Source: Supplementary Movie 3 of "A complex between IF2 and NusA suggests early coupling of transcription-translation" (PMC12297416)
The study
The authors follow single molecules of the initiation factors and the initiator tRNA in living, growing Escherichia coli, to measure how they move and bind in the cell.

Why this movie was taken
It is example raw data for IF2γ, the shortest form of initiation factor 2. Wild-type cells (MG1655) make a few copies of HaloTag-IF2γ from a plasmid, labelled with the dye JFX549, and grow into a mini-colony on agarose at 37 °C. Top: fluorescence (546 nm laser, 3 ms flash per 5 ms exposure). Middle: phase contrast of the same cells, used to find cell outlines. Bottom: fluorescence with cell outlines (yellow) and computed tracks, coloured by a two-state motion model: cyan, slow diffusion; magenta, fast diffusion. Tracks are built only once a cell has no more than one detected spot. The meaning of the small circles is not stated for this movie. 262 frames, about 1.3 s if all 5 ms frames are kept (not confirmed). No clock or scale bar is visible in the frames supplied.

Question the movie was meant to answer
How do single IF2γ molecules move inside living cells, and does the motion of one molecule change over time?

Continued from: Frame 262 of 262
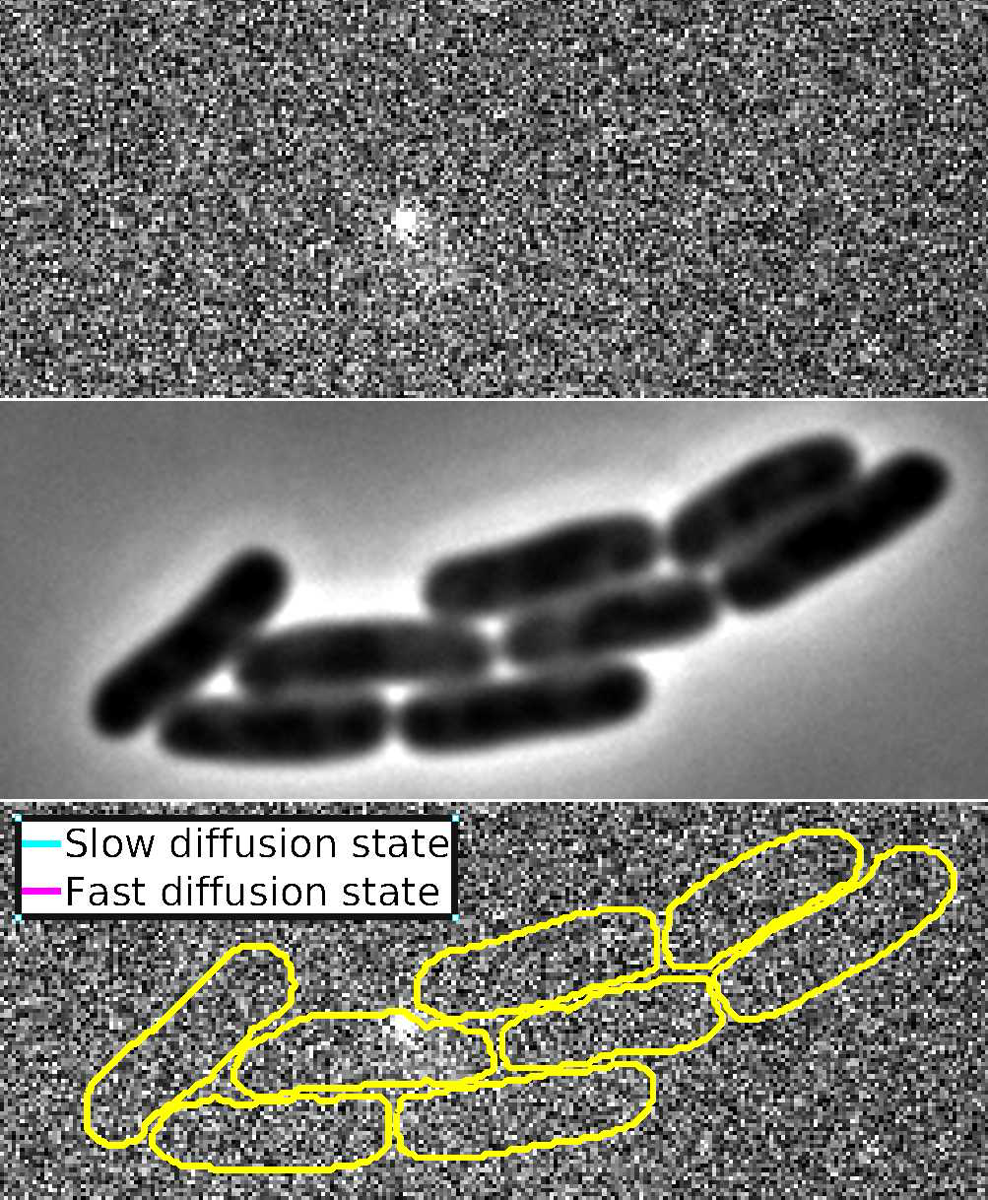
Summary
IF2γ alternates between a mobile search and slow episodes that probably reflect binding to large partners such as 30S subunits. These eight *E. coli* cells hold only a few labelled copies, so individual molecules can be followed for about 1.3 s, assuming 5 ms frames. From the start, some molecules wander while others hold still. By about 125 ms, molecules in the central and rightmost cells have stopped roaming and turned slow. The rightmost one holds its site for about 240 ms, leaves it at about 330 ms and then searches in fast steps, without settling stably, until it is lost near the end. The upper right molecule stays around one site for about 0.8 s, mostly labelled slow. A signal reappears there, moves, then slows for about 0.3 s until it vanishes in one step; whether it is the same molecule is unknown. One site in the former three-spot cell holds a compact, nearly fixed spot for about 1.2 s, mostly untracked. Other molecules disappear along the way, probably mostly by bleaching. In the last frames, only the former three-spot cell keeps a signal.

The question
IF2γ molecules move both rapidly and almost not at all, and one molecule can change between these modes. The movie answers this partly. Fast-to-slow switching within continuous tracks is clear in the central and rightmost cells (frames 14–34) and in the upper right cell (frames 170–222). Slow-to-fast switching is best shown by the rightmost molecule (frames 58–72), whose site shifts by about a third of a cell width, and by the molecule that leaves a cell pole (frames 26–58). Fast steps double back, as in undirected diffusion. In the paper's companion movie of labelled 30S subunits, tracks are drawn almost entirely in the slow-state colour used here, which fits 30S binding, but partners are not identified in this movie. Some tracks carry fast labels despite little movement. Broad haze does not report fast motion: it is too wide to arise in a 3 ms flash and mostly marks molecules out of focus, so it interrupts tracks and, with bleaching and dark periods, blurs several transitions. Too few molecules are tracked to give reliable rates.

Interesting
1. Slow episodes differ greatly in length: about 0.13 s in the central cell, 0.24 s in the rightmost, 0.3 and 0.8 s in the upper right, and perhaps 1.2 s in the former three-spot cell. Most are cut off by loss of signal. The long ones could be stalled initiation complexes, or repeated rebinding nearby. Confidence is low, from few examples. Sparser illumination could test it, as could a GTPase-defective IF2γ, because impaired GTPase activity keeps IF2 on the ribosome [PMC8709274].

2. Some molecules stay compact and confined yet are labelled fast (lower right, frame 34; former pole molecule, frame 81). Two states may hide an intermediate, such as brief contacts or IF2γ on a freely diffusing 30S subunit. Confidence is low to moderate, because localization error matters. Models with more states, fixed-cell controls and 30S tracking could separate these.

3. The nearly fixed molecule in the former three-spot cell drifts by about a third of a cell width and back (frames 86–174), perhaps riding an mRNA-bound complex or polysome. The drift is clear, because the upper right molecule barely moves while it begins; its cause is a guess. Two-colour tracking with ribosomes, and rifampicin to deplete mRNA, could test it.

